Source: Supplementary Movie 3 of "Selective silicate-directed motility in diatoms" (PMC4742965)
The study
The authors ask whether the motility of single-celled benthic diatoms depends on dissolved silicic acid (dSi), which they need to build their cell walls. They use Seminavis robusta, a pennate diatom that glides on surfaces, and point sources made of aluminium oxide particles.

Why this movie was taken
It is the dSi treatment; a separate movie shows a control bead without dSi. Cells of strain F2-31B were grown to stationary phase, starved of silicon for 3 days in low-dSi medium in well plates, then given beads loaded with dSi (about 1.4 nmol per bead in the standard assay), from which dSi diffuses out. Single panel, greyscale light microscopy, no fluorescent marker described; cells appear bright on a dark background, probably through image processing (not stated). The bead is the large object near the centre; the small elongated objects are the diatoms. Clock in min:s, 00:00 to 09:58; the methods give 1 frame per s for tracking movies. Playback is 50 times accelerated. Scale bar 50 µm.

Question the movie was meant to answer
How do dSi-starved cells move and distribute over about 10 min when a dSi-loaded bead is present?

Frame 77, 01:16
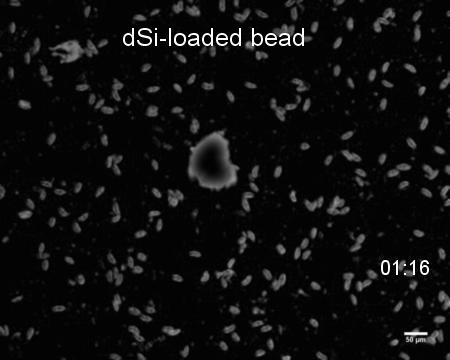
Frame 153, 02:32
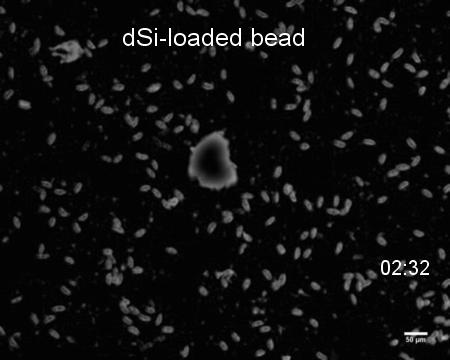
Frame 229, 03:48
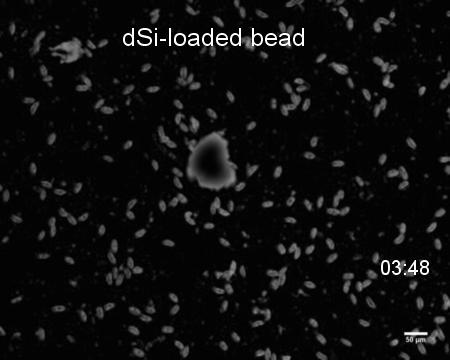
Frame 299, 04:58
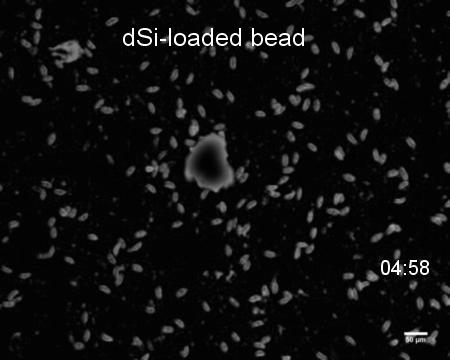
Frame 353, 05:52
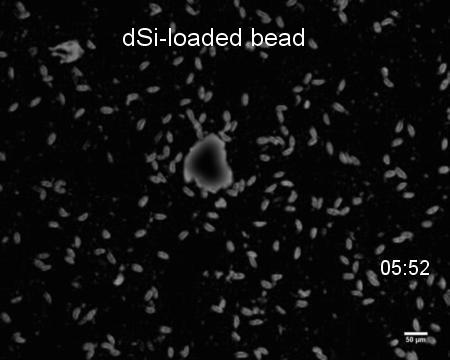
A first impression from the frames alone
Parked cells start gliding after a delay, sooner near the dSi source than far away. Seen: most cells are parked at first. By about 02:32 the gliding share 100-200 µm from the bead has roughly doubled while distant cells have changed little, and distant cells become more active by about 04:58. About half of the initially parked cells within 250 µm have left by 03:48, against a quarter beyond 350 µm. Known: a small solute diffuses a few hundred micrometres in about a minute or less, so simple diffusion may be too fast to explain a spread lasting minutes. Inference: dSi may switch resting cells into gliding after a physiological lag or above a dose threshold, which is a separate effect from steering. Slow release from the bead, a relay by collisions, or recovery from handling could also explain it, and control cells also wake somewhat.

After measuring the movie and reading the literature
Near-first gliding seen, but silica trigger unproven
In one movie, resting silicon-starved diatoms near a silica-loaded bead started moving sooner than distant ones, but they left no sooner than resting diatoms around a blank bead, so this pair of movies does not show that silica wakes resting cells.

The decisive test came out against the silica reading. Parked cells within 250 µm of the dSi bead left at a median of 190 s (n=25). Around the blank bead the medians were 304 s within 250 µm (n=19, p=0.36) and 226 s over all parked cells (n=73, p=0.68). What stands out is that cells far from the dSi bead were late: 327 s (n=61) against 223 s far from the blank bead (n=38, p=0.005). When only departures followed by a continuous track count, near and far rates are 0.188 and 0.112 per min with dSi (9 and 20 events) and 0.201 and 0.120 without (9 and 9): the same contrast.

The reader's description of this one movie is nevertheless largely right. By 03:48, 15 of 25 near cells but 16 of 61 far cells had left. The gliding share at 65-250 µm rose from 0.23 to 0.50 by about 3 min and 0.74 by 6 min, while beyond 350 µm it was 0.23, then 0.44. A tracking-free measure agrees. But many scored departures are nudges or pivots, and only 9 of 25 near cells have a confirmed glide.

The far wake-up needs no dSi: the blank-bead movie wakes too, and the paper's Supp Fig 3 shows bin C rising alike in both treatments. The low starting share, against about 85% motile in starved cultures (Fig 1b), suggests recovery from handling or light; that is inference.

A dSi effect is not excluded. From about 150 s the near share exceeds the control, 0.74 against 0.46 at 300-375 s, and moving cells drift inward. Arrival of moving cells, recruitment, or both could do this. Samples are small, there is one movie per treatment in this strain, and the bead-addition time is unknown, so lag, dose and build-up (about 460 s in the paper) cannot be told apart. Collisions are poorly constrained. P36 and Navicula are already active at clock zero and do not test onset.

The paper plots the same event as mean speed: up near the bead with dSi (Fig 3a). In bin B, a 4.2-fold rise in share outweighs a 1.2-fold rise in the speed of movers. But in bin A movers also speed up 1.5-fold (8 and 46 tracks), and control bin C shows a 3.2-fold share rise, so share dominance is not a silica effect. The nearest follow-ups I opened, PMC6331598 and PMC6460271, report speed. Little new is left: a note that mean speed mixes share and speed. Replicates with known bead-addition times are needed.

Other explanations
Local dSi recruits parked cells: 25%. For: within-movie order, near share 0.74 v 0.46, near hazard at 150-300 s 0.104 v 0.027 per 15 s in control (confirmed tracks 4 v 2 events). Against: no earlier departure than control overall, and equal early hazard.
dSi reaches far cells later by slow build-up: 15%, untested. The paper itself assumes about 460 s to steady state, so 'diffusion is too fast' is weak; lag and dose threshold cannot be separated; bead addition time is not known.
Collision relay: 10%. Near hazard at 30-150 s with a moving neighbour 0.039 v 0.053 without; contact coefficient 0.26 (-0.27 to 0.80), imprecise. Beyond 350 µm at 150-300 s it is 0.080 v 0.045, in favour.
Local difference in cell state or patchiness: 40% likely to contribute; one movie per treatment, though quadrants agree in sign.

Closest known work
Nearest: PMC4742965 (source, opened): mean speed by distance bin and time, near rise with dSi, far rise in both treatments. What is left: splitting speed into share moving and speed of movers, and departure times.
PMC6331598 (passages opened): speed doubles around dSi or diproline beads over 10 min; no share by distance in those passages.
PMC6460271 (passages opened): speed doubles near phosphate beads after 45 min; bulk slows, gradients increase motility; no such split in those passages.

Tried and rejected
My first reading, dSi recruitment as the main cause, was dropped after the direct dSi-v-control cohort test.
Split of mean speed, 0-75 v 225-450 s, fold share and fold speed of movers (95% by track): dSi bin A 3.51 (1.65-9.94) and 1.49 (1.13-2.36), 8 and 46 tracks; bin B 4.17 (2.67-7.88) and 1.20 (0.94-1.61), 30 and 141 tracks; bin C 1.65 (1.16-2.56) and 1.28 (1.11-1.49); beyond 2.81 and 1.15. Control B 1.74 (0.94-3.43) and 1.30; C 3.21 (1.94-6.22) and 1.01; beyond 1.80 and 0.96; control A not computable. So movers do also speed up in dSi bin A, against a pure on-switch, and share dominance is not special to dSi.
Drift, repeated frames and threshold choice rejected as causes. A check crashed; rerun as a check. P36: later quieting nearest the bead (200-300 µm share 0.8 to 0.44 by 15-20 min, beyond 400 µm 0.63-0.67), confounded by crowding; its captions already mention stopping.

